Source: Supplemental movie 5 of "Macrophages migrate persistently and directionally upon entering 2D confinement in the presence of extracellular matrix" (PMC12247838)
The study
The authors film mouse bone marrow-derived macrophages moving in the thin space between a glass-bottom dish and a 1% agarose gel, and test how entering this confined space, and fibronectin on the glass, affect their migration.

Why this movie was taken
In the standard assay, cells are loaded in a well punched in the gel, adhere there, then crawl under the agarose. Here they were instead injected directly under the agarose, so they could not adhere to the fibronectin before being confined. The glass carries a uniform coat of 10 µg/mL fibronectin, with no gradient. The cells appear to be the functionally wild-type line (no knockout or inhibitor is mentioned). Single panel, greyscale transmitted light (probably relief contrast, 20x); no fluorescent marker is visible. The caption calls the field Zone 2. Scale bar 50 µm. No clock is printed; the paper's overnight movies use 10 min intervals, but the interval and length of this one are not stated.

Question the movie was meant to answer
How do macrophages move under agarose when they have not adhered to fibronectin before confinement?

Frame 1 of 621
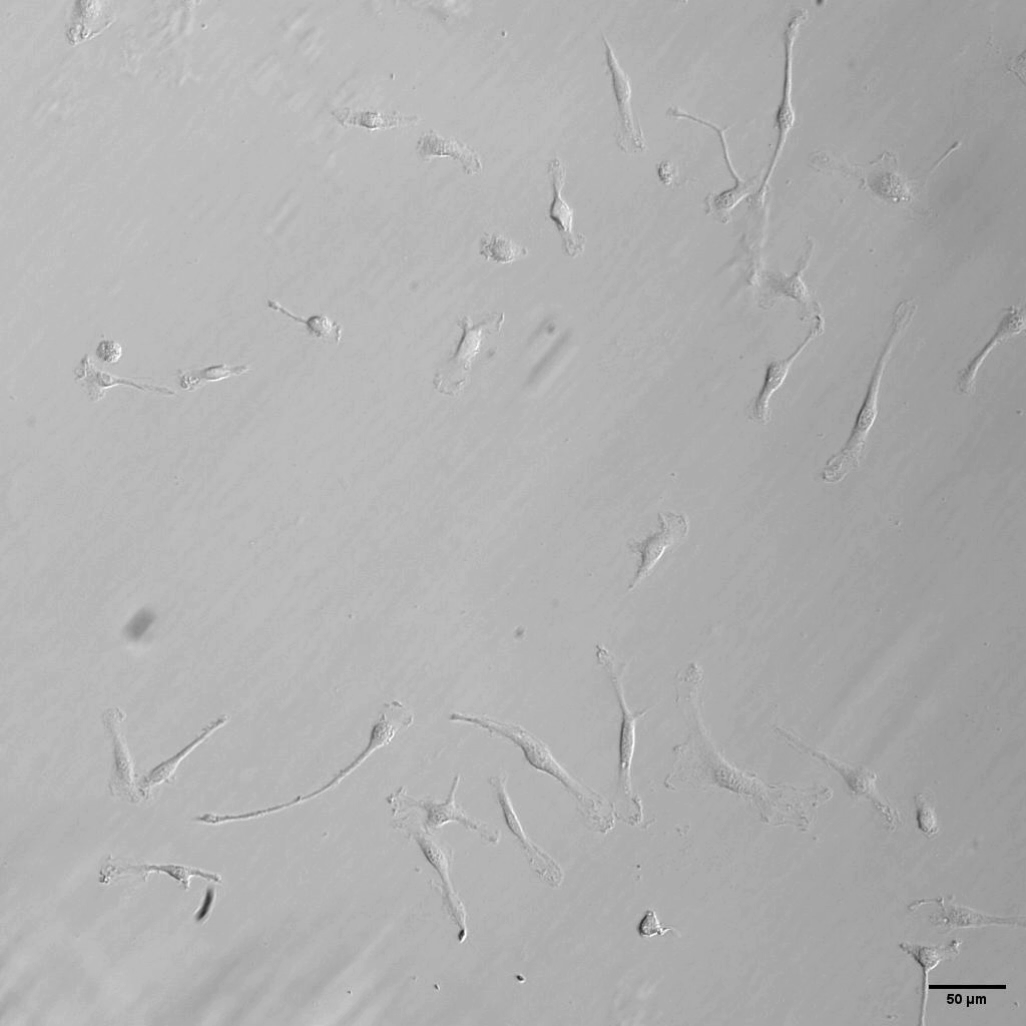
These are mouse macrophages flattened between fibronectin-coated glass and an agarose gel, with adhesive protein below and soft polymer above. On open fibronectin, macrophages normally crawl by Arp2/3-driven actin polymerisation that pushes out a lamellipodium; integrins grip the matrix, and myosin II contraction pulls the cell body and releases the rear. Under confinement, many leukocytes can rely less on adhesion, pushing against both surfaces instead. Injecting the cells directly under the gel removes the adhesion step before confinement, so the movie asks whether that history shapes how they move. It does not remove fibronectin, which they can still bind now.

The cells are already well spread and polarised, so they had probably been under the gel for some time before filming. Many have a nucleus-containing body between a broad, ruffled lamella and a thin process, the longest cell spanning about 150 µm. That process is probably a rear still held by adhesions, although a still image cannot prove which end leads. Others are bipolar with a lamella at each end, or branched, suggesting competing protrusions, and a few remain small and rounded. Their axes point in different directions, as expected on a uniform coat with no gradient. Most cells are separate, with a few touching.

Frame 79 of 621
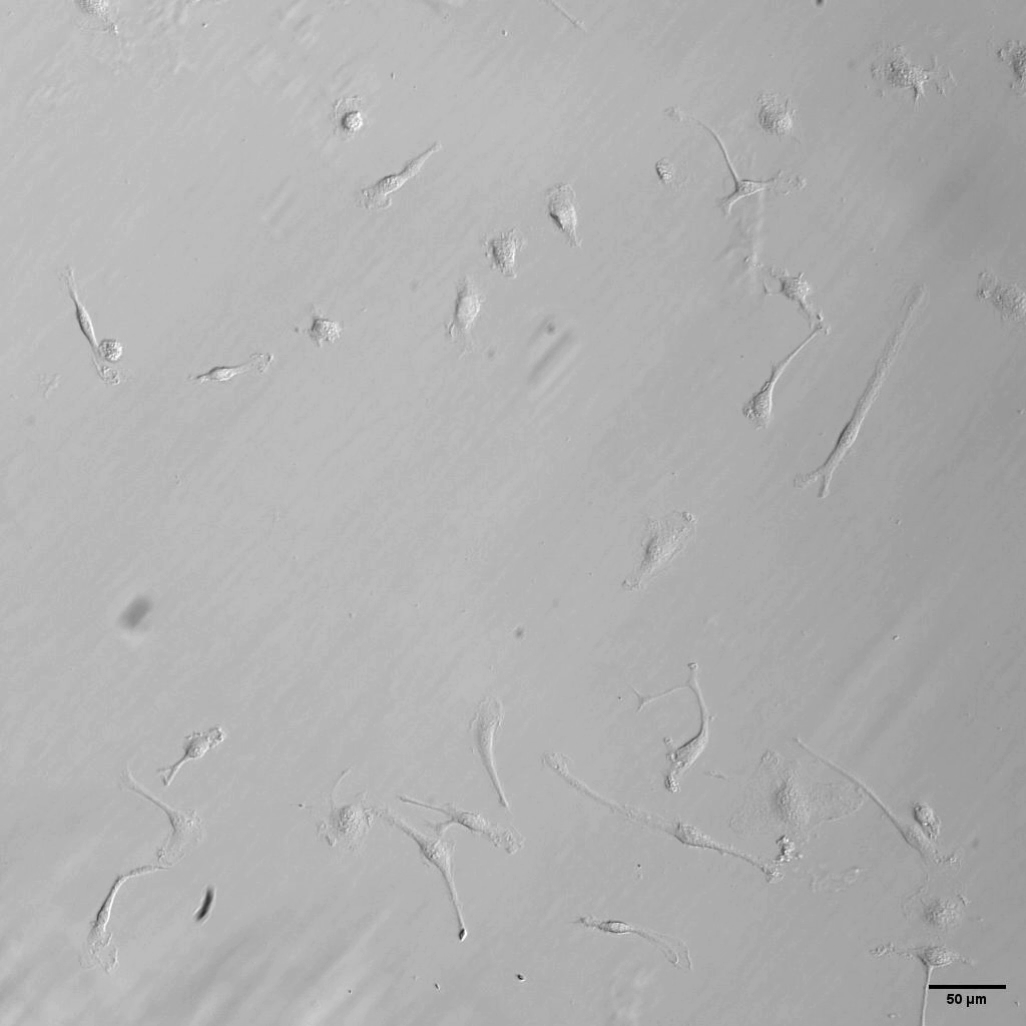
The macrophages can spread, polarise and crawl while confined, but many do not keep one front. A compact cell near the lower edge spreads, then becomes bipolar, so shape change does not require adhesion before entry; integrins are probably binding fibronectin now, although movies without adhesion markers cannot separate this from friction against both surfaces.

One neighbour moves persistently: its body advances about 110 µm behind a broad lamella, drawing out a long rear that follows more slowly, as expected when release lags protrusion. Another loses its lower lamella, forms one at the opposite end and moves that way, turning its old front into a tail. A branched cell swings its axis as arms compete, probably for actin and membrane, and others shorten or stay put while ruffling.

Earlier I read thin processes as rears, but the longest-tailed cell moved its body toward its process, so shape alone does not reveal direction.

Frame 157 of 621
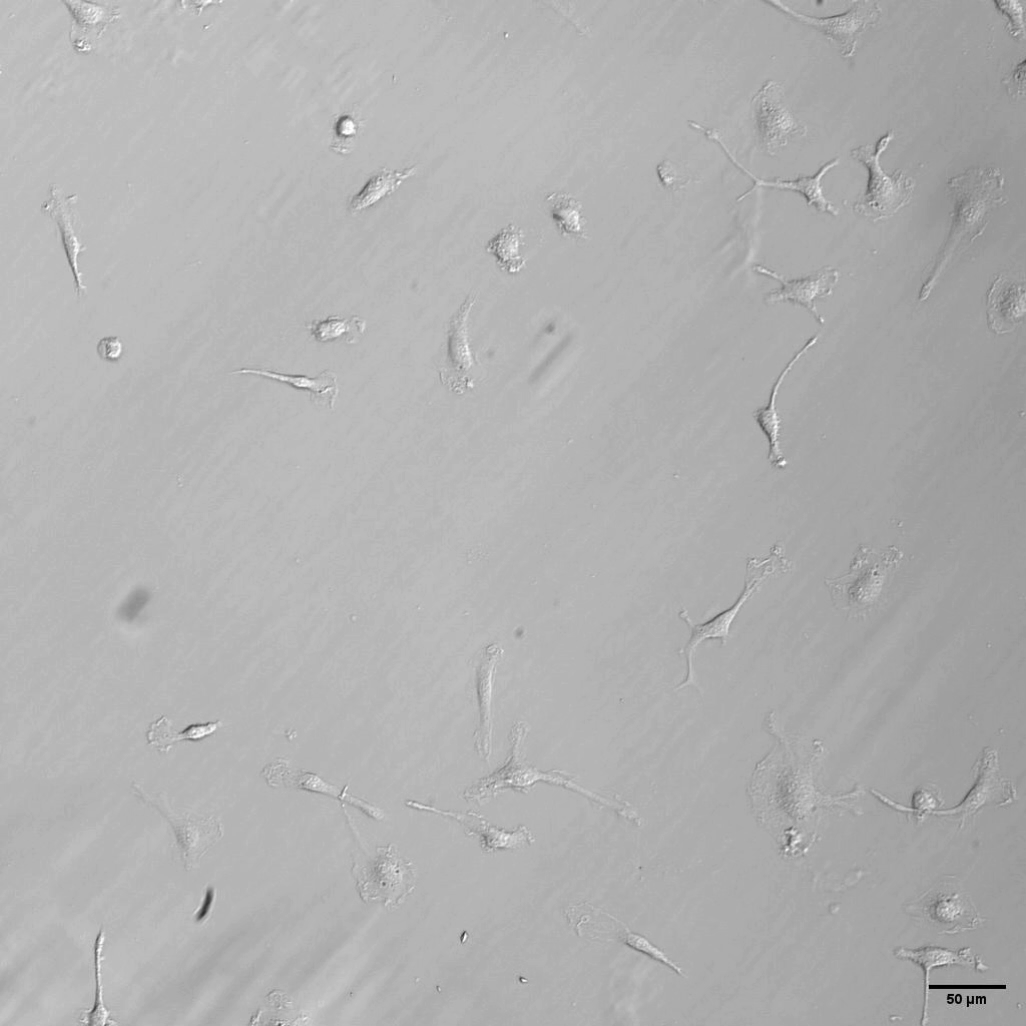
Several macrophages now hold one front long enough to travel, so confinement without prior adhesion does not keep them from migrating persistently. The longest cell broadens the lamella at one end, withdraws its forked opposite end and carries its body roughly 170 µm. The broad cell in the middle of the field travels about 140 µm, then loses its tail and spreads in all directions. Headings differ between cells, which argues against drift or a shared cue.

Rear release can limit progress. One cell advances while its tail tip stays fixed beside a particle; the tail stretches, lets go and shortens, leaving the particle behind. Myosin II contraction probably pulls against the anchored tip until its adhesion fails.

A persistent run can still end in reversal. The long cell near the lower edge, which ran about 110 µm earlier, turns its trailing end into the front and crawls some 125 µm back, close to where it began. The new front reaches a neighbour's rear and divides into two arms. Contact may have disrupted its polarity, but cells here also branch without touching, and in fly haemocytes repulsion was not seen after contact with another cell's rear [PMC4398973]. The branched cell moves while replacing its arms, whereas several compact cells merely ruffle in place.

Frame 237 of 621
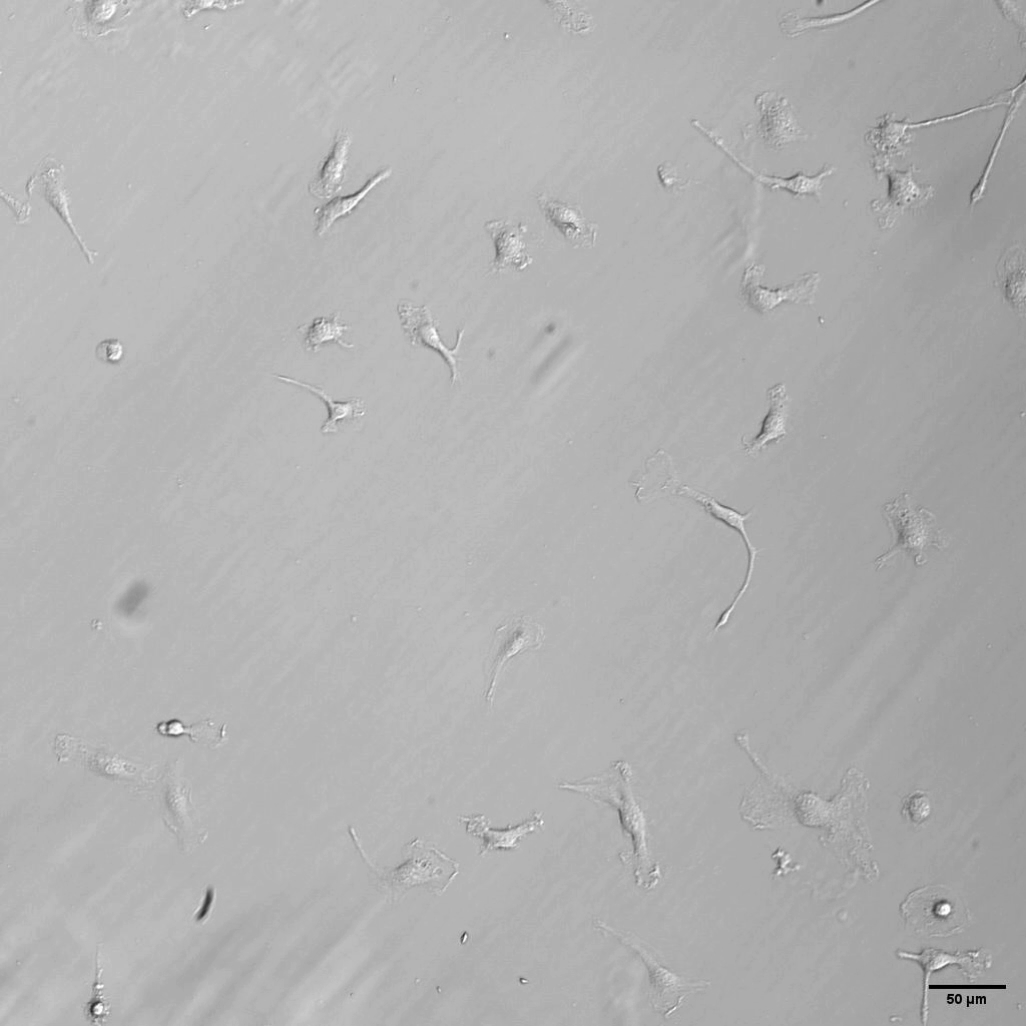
Macrophages keep migrating under the gel, and several now steer by letting one protrusion take over from another. In the lower middle, a branched cell carries its body about 75 µm into its own long arm, then swings onto a new axis. The cell near mid-field whose process nearly touched a neighbour moves its body toward that process, returns, then pulls the process in, ending almost where it began. Activity alone therefore does not produce travel; myosin II probably pulls both ways until one anchorage yields.

Another branched cell crawls up to this one's front, then sends a new lamella sideways while its tail lags. This could be contact repulsion, as described in fly haemocytes when two moving lamellae meet [PMC4398973], but a newcomer at the upper right stays touching the cell it meets.

A lower-left cell runs persistently, roughly 135 µm, past a neighbour. A rounded cell flattens and elongates, so spreading can occur under confinement. Rounding has different outcomes elsewhere: a bright cell at the lower right keeps a ruffling skirt, whereas a long-tailed cell at the lower-left edge collapses into a compact clump, its tail breaks into beads and it stops moving, which suggests that it is dying.

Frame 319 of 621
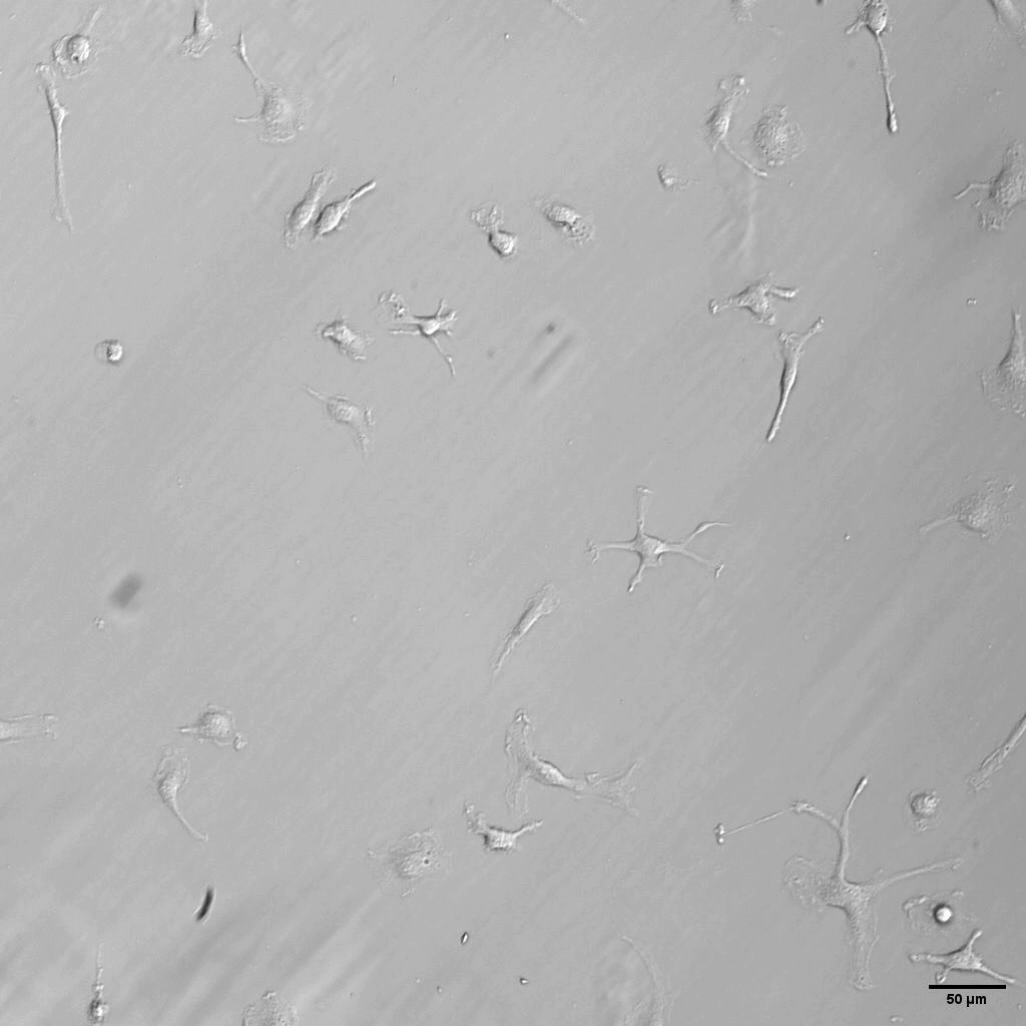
The macrophages keep moving under the gel, and polarity reverses easily. In the upper middle-right, a cell carries its body about 70 µm along its own process, leaving its former front behind as a tail. A lower-middle cell first moves about 45 µm one way, then replaces that front with a broad lamella at its other end and travels some 70 µm back. Rho–myosin II contraction has probably shifted to the old front while actin assembly takes over at the other end.

The long branched mid-field cell first advances about 55 µm, then replaces its broad lamella with five narrow arms and nearly stops, as if no arm now dominates. The large lower-right cell withdraws an arm but leaves its tip behind on a thin retraction fibre. The tip holds its place at first, then slides about 20 µm toward the cell, so its grip outlasts arm retraction but has begun to fail.

The touching upper-right pair separates on different headings, so that contact was temporary; repulsion is possible but unproven. The bright cell above the lower-left runner, which had partly rounded, spreads again, so its rounding was not death. The collapsed cell at the lower-left edge stays motionless, and a small round cell farther up remains inert.

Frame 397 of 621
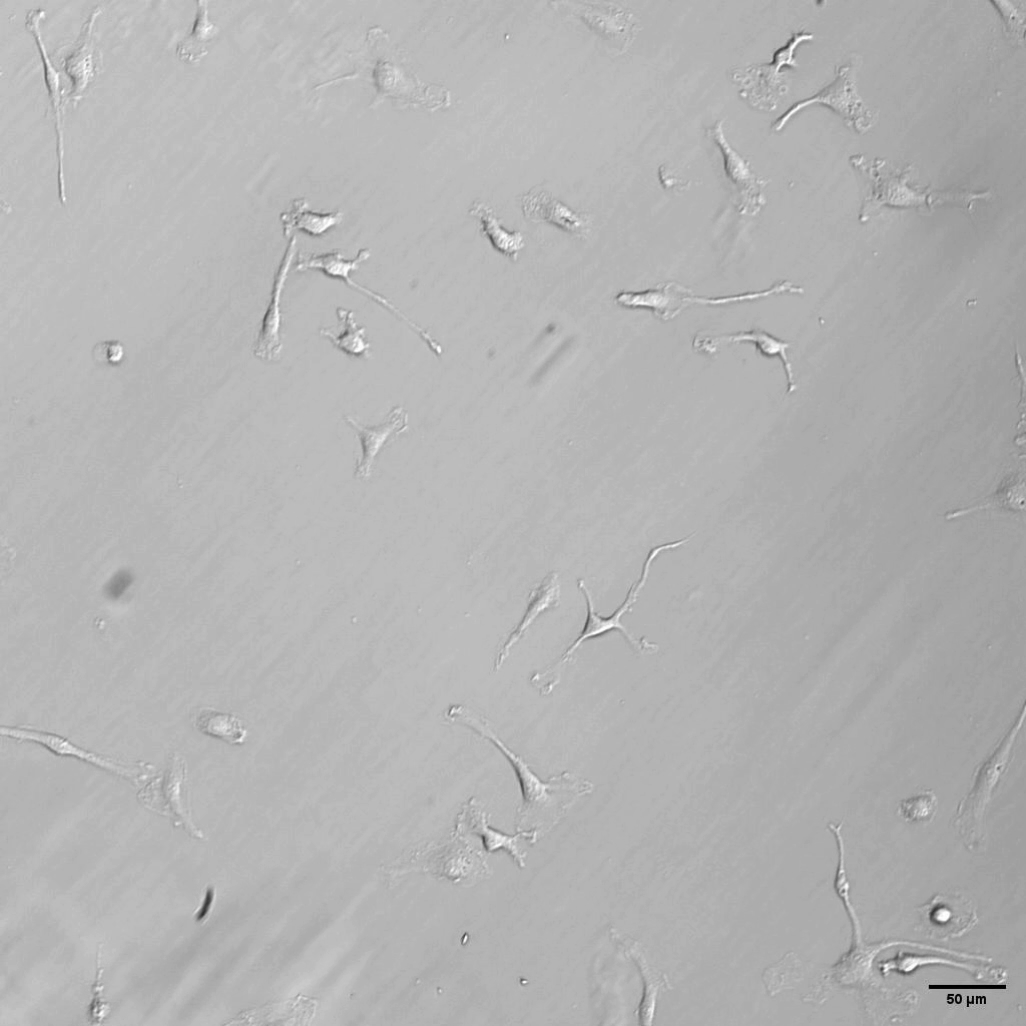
Rear release, rather than protrusion, now seems to set how long these macrophages become, since several bodies advance while their tail tips barely move. In the upper middle-right, a compact branched cell widens a lamella at one end and moves about 65 µm, drawing an arm whose tip stays put into a long tail. The branched cell left of mid-field does the same over roughly 70 µm. These tips are probably held by integrins on fibronectin, but friction in the gap could contribute. Not every hold lasts: the large lower-right cell reels in the tip it had left on a retraction fibre, dragging it some 60 µm back to the arm.

The five-armed cell resumes travel as it loses arms, becoming nearly bipolar, and shifts about 60 µm before branching again. This supports my earlier idea that balanced arms stall the body. At the upper right, the broad, round cell breaks symmetry and grows a tail, whereas another withdraws its long process.

Contacts have mixed outcomes. The upper middle-right neighbours nearly meet and then take separate paths. At the left edge, the lower-left runner appears to come back along its own tail; it reaches its neighbour and remains in contact. In fly haemocytes, repulsion needs moving lamellae to meet [PMC4398973], so differences in which parts touch may explain some of this.

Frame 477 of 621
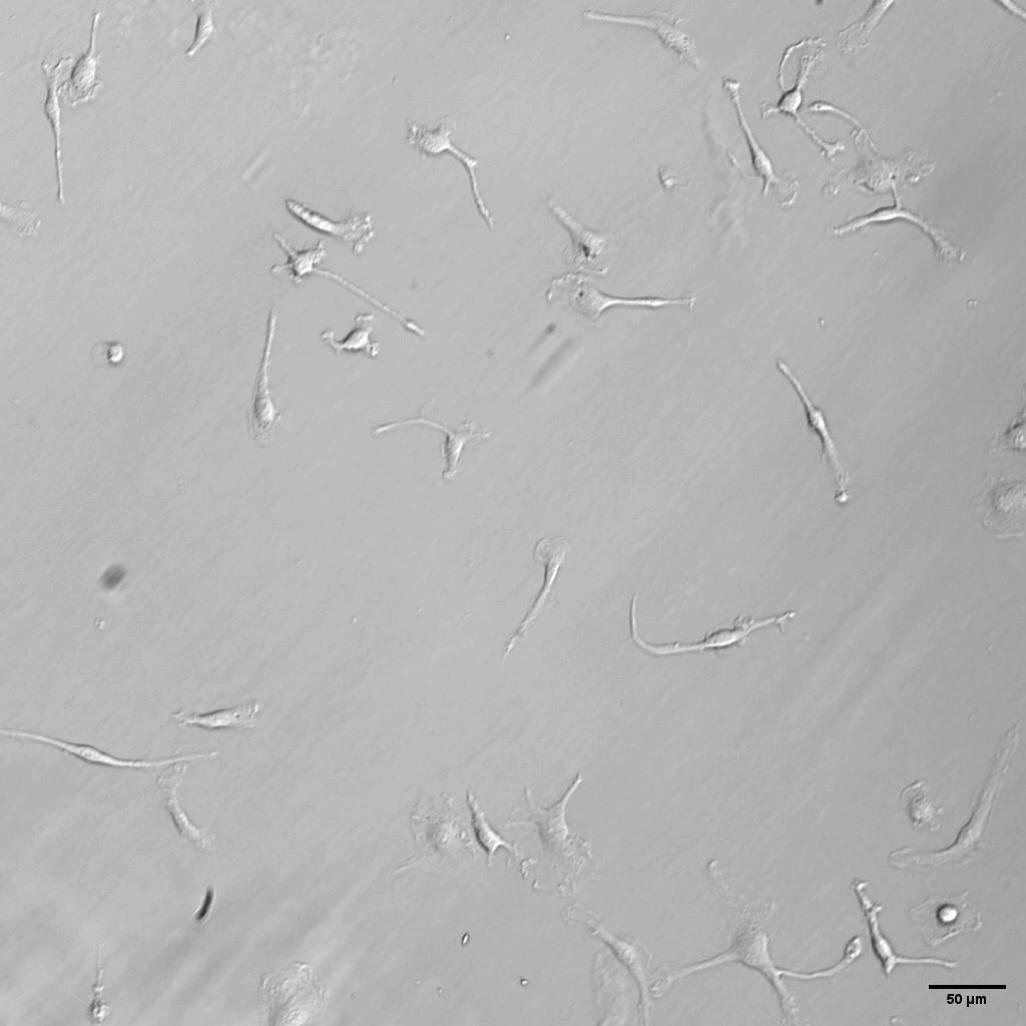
The macrophages keep advancing, anchoring and retracting, and one shows that these steps can overlap and run backward. In the upper middle-right, a long-tailed cell lunges about 40 µm, then its body slides some 50 µm back toward its shortening tail while a second lamella opens at the tail end. The original front then wins again and the body advances about 55 µm; by then the tail end has drawn in about 70 µm. Retraction may free membrane and relieve drag, but here it also briefly repolarises the cell. The compact cell above mid-field crawls about 75 µm while its new tail tip stays near its starting place.

The former five-armed cell shows that anchorage is not confined to the tip, as I had implied. It drops all but a few arms, turns sharply and travels about 80 µm, yet its tail keeps the bend. The corner sits where a side arm had branched and barely moves as the body leaves. That arm could have balanced the pull at first, but the corner remains after it has shrunk away, so adhesion or friction probably holds it.

Below the retracting cell, a bent bipolar cell broadens its lower arm, then moves its body that way, turning the opposite arm into a tail. At the upper right, a travelling cell passes a broad neighbour despite contact, so touching alone does not repel these cells.

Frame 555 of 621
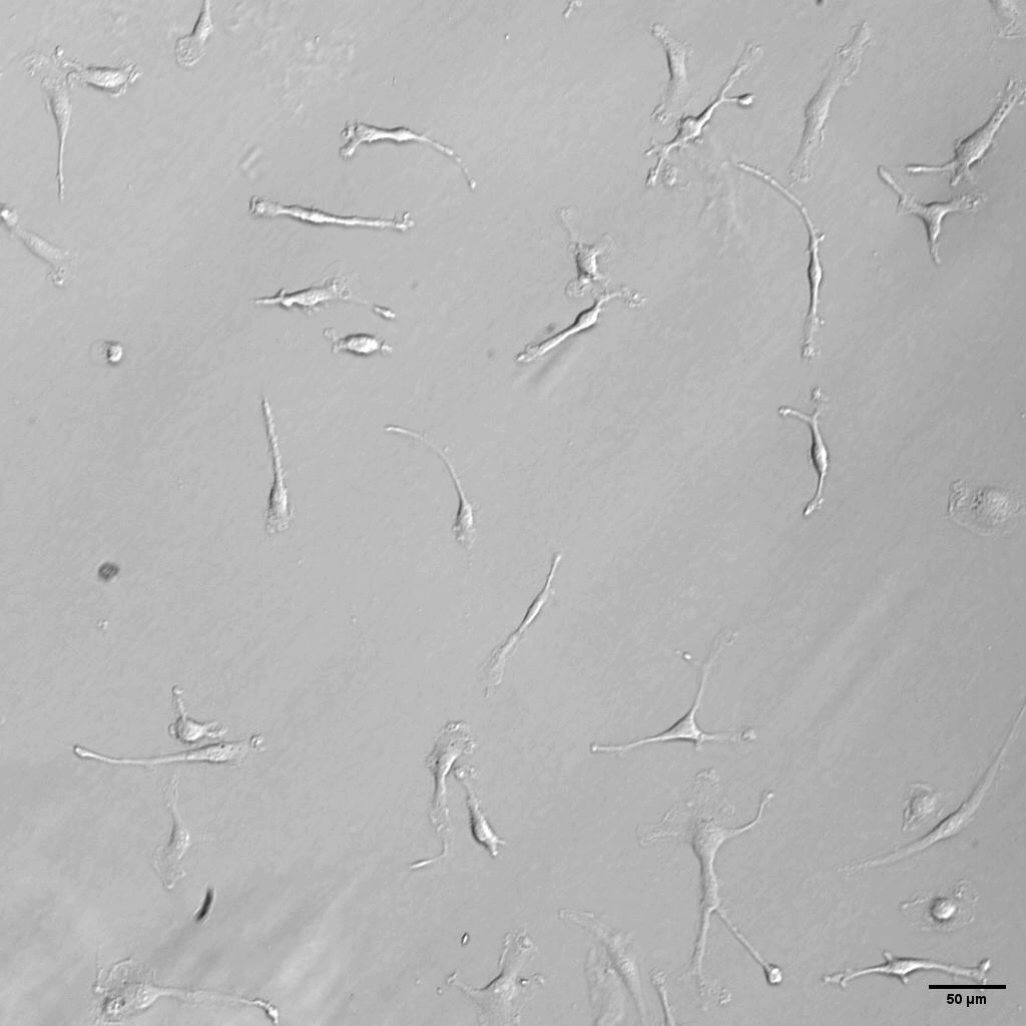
Tails can serve as return routes as well as trailing rears. At the upper right, two macrophages overlap and then separate; the one that had passed beneath its neighbour stretches its body far from its tail tip. Its front then thins, and the body returns roughly 70 µm along the tail while the tip is dragged about 40 µm toward it. The front probably lost its grip first, letting myosin II pull the two ends together, with the tail holding better but not fast. The slender central cell also reverses, replacing its rounded lamella with one at the opposite end.

The former five-armed cell withdraws only the stretch of tail beyond its bend. The remaining arm then ends close to the old corner and stays there for much of this interval before letting go, so the corner was probably a true local anchorage. Meanwhile the cell branches into four or five arms again and slows, as in its first stall, then moves on as it drops them. Left of it, a branched cell resolves to one front and crawls about 50 µm, its curved tail still held near the tip.

Persistent travel continues too: one lower-middle cell covers about 110 µm. The bipolar cell at right instead shuttles between two active ends, with little net displacement.

